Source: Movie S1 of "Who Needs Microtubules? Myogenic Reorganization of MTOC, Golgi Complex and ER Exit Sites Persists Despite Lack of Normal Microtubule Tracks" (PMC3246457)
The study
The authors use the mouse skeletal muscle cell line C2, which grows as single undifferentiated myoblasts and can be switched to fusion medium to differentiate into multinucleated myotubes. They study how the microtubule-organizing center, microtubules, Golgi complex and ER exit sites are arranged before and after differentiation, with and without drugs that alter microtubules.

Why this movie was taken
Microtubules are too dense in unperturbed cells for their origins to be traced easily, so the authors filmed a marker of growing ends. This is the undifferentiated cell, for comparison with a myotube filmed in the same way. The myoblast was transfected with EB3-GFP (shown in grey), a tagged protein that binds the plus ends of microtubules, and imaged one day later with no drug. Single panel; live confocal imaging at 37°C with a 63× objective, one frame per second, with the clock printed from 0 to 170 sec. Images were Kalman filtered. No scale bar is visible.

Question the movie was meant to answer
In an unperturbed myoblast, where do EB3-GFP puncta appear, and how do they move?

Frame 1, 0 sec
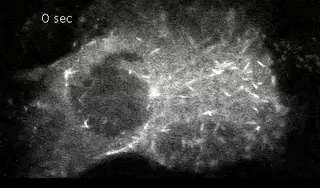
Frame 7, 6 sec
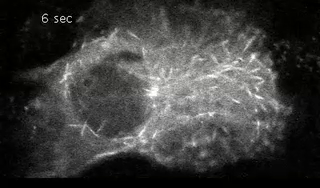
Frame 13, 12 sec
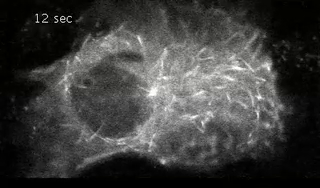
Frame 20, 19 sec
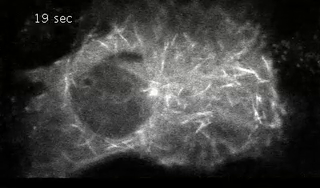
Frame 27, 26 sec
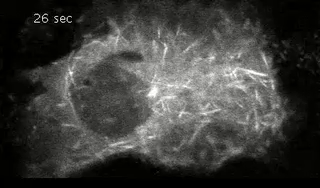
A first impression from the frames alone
One stretch of the far nuclear rim repeatedly releases growing ends in an undifferentiated myoblast. Frames: a bright spot recurs at nearly the same part of the rim from the first frame on and is strongest near frames 141-156. Single ends or pairs move outward from this stretch in several separate episodes. A bright band along the upper rim leads into the spot, and at least one departure follows signal arriving over the nucleus. Known: nuclear-envelope nucleation is a feature of differentiating muscle, and minor non-centrosomal growth is reported in undifferentiated myoblasts. Inference: this is either a weak nuclear-envelope source, present before differentiation, or a fixed exit where microtubules rounding the nucleus are gathered and splayed. The recurrence at one place is what makes it worth testing.

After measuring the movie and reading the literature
A far nuclear edge repeatedly emits microtubule ends
In one undifferentiated muscle cell, a bright stretch of the nuclear edge opposite the centrosome repeatedly sent out growing microtubule ends; at least 3 of 10 had already been growing over the nucleus, and whether any of the rest began at the edge cannot be told from this movie.

In this undifferentiated C2 myoblast the centrosome sits at the right edge of the nucleus. The first reader noticed that a stretch of the opposite edge, facing the narrow process, is repeatedly bright and repeatedly sends growing ends outward. That is correct. The stretch was above threshold in 77-100% of frames, against 10-57% at other positions on that half of the rim, and brightest around frames 141-160. Drift, bleaching and saturation are too small to explain it. Ten tracked ends left it in separate episodes. This is one cell.

Do microtubules start there, or only pass? The tests that would decide, tracking in depth or removing the centrosome, cannot be run on this movie. The authors' measure, ends leaving minus ends arriving, gave 5 and 4 at the rim spot, or 8 and 9 with a wider circle, ordinary for this cell, while the centrosome gave 13 and 2, or 23 and 3. But the same method found no net release at the three myotube nuclei in Movie S2, 17 leaving against 21-23 arriving, although the authors report release from myotube nuclei. So it excludes only a source of centrosome strength. Counted over the whole sector, 6 left and 3 arrived, which leans slightly the other way.

Passing is directly seen in part. Three of 10-11 outward crossings are continuous tracks from over the nucleus, and tips over the nucleus here moved toward the rim in 6-7 tracks against 1, though other sectors show the same tendency. The flare at frames 141-156 follows ends converging from over the nucleus and along the upper rim. The remaining 5-6 crossings were first detected at the rim. That a recent arrival preceded 4 of 10 departures means nothing, since 46-48% is expected by chance.

In the paper's other myoblast, regrowth after nocodazole lit the centrosome while the far rim dimmed. That shows only that a far-rim source is not general.

I favour a crossing point where microtubules passing the nucleus meet and splay, at about 65%, with a weak local source at about 22%. The latter would not be surprising. The paper's Figure 6 shows partial pericentrin belts from which microtubules regrow in early myocytes, rare in myogenin-negative cells, and PMC2788420 counts about 15 ends near the nucleus of undifferentiated myoblasts after cold. The paper does not report or mark this stretch. What is left as new is a live description of one such stretch in one cell, so interest is low.

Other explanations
1. Weak local nuclear-envelope source, possibly a partial pericentrin belt (about 22%). For: 5-6 of 10-11 crossings first detected at the rim; sector count 6 out/3 in; the source paper's Figure 6C,D shows partial belts from which microtubules regrow, in differentiating myocytes, and Figure 6F plots roughly 3% of myogenin-negative cells with partial belts (read from the bar); PMC2788420 counts 15+/-11 EB3 comets within 2 um of nuclei of undifferentiated myoblasts after cold. Against: spot net is ordinary, but this test is insensitive to weak sources; in the S4/S5 myoblast the far rim (0-60 degrees) fell from 123 to 107 grey levels while the centrosome box rose from 135 to 224 after washout, but that is one other cell and partly general intensity loss (top rim 102 to 93 by frame 60).
2. Cytoplasmic focus or Golgi fragment beside the rim (about 8%). For: such foci exist in 3T3 cells (PMC6698575). Against: Golgi and pericentrin lie on one side of the nucleus in the undifferentiated cells shown in Figure S3; no marker in this movie.
3. Artefact as the whole cause (about 5%): Kalman trails, EB3-GFP on a bundle, or an edge effect. Trails and bundling may add to the steady brightness. Against: discrete ends move out and other far-rim positions are less bright.

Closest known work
Nearest: PMC2788420 (opened, passages). Cold regrowth in H-2K myoblasts: 49% of growth centrosomal in undifferentiated cells; 15+/-11 EB3 comets within 2 um of the nucleus, rising to 72+/-40 and 187+/-72; at early differentiation regrowth comes mainly from the part of the nuclear surface richest in pericentrin. Same: minor growth near the nucleus before differentiation, and patchiness. Differs: fixed cells after depolymerisation; patchiness was in early differentiating cells. What is left as new: only a live, steady-state description of one recurrent exit stretch in one cell.
Source paper PMC3246457 (opened): partial belts with regrowth, Figure 6.
PMC8523159 (opened, passages): regrowth from the centrosome in control cells and from the envelope once myogenin is expressed.
PMC6698575 (opened, passages): steady-state EB3 tracking in 3T3; non-centrosomal foci mostly near the cell edge.
PMC5640514 (opened, passages): envelope nucleation in muscle via nesprin-1alpha/Akap450.
PMC1971230 (opened, passages): EB3 in myoblast elongation; nothing on this in what was read.
PMC11853192, PMC2676252: search results only, not opened.

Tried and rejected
Leaving-minus-arriving as proof against a weak source: rejected, because the same tracker missed the myotube nuclei of S2 (left nucleus 12/4-6, middle 4/8, right 1/9). Tracks parallel to the myotube axis that begin and end near nuclei may dominate there (inference).
Preceding arrivals as evidence of relay: rejected, at chance level.
Lagged correlation over-nucleus to rim to outside: inconclusive.
S4 count: centrosome position gave 2/0, positive control failed; S4 far-rim crop shows scattered ends only.
S5 late frames: rim profile invalid because the nucleus is cut by the frame shift.
Burst at lower left (84,123), frames 1-10: several arms spread from one point, but it is a single episode that began before the movie; count 2/1.
The tracker undercounts: centrosome net 20 in about 167 s, about 12 per 100 s, against the paper's 14-32.

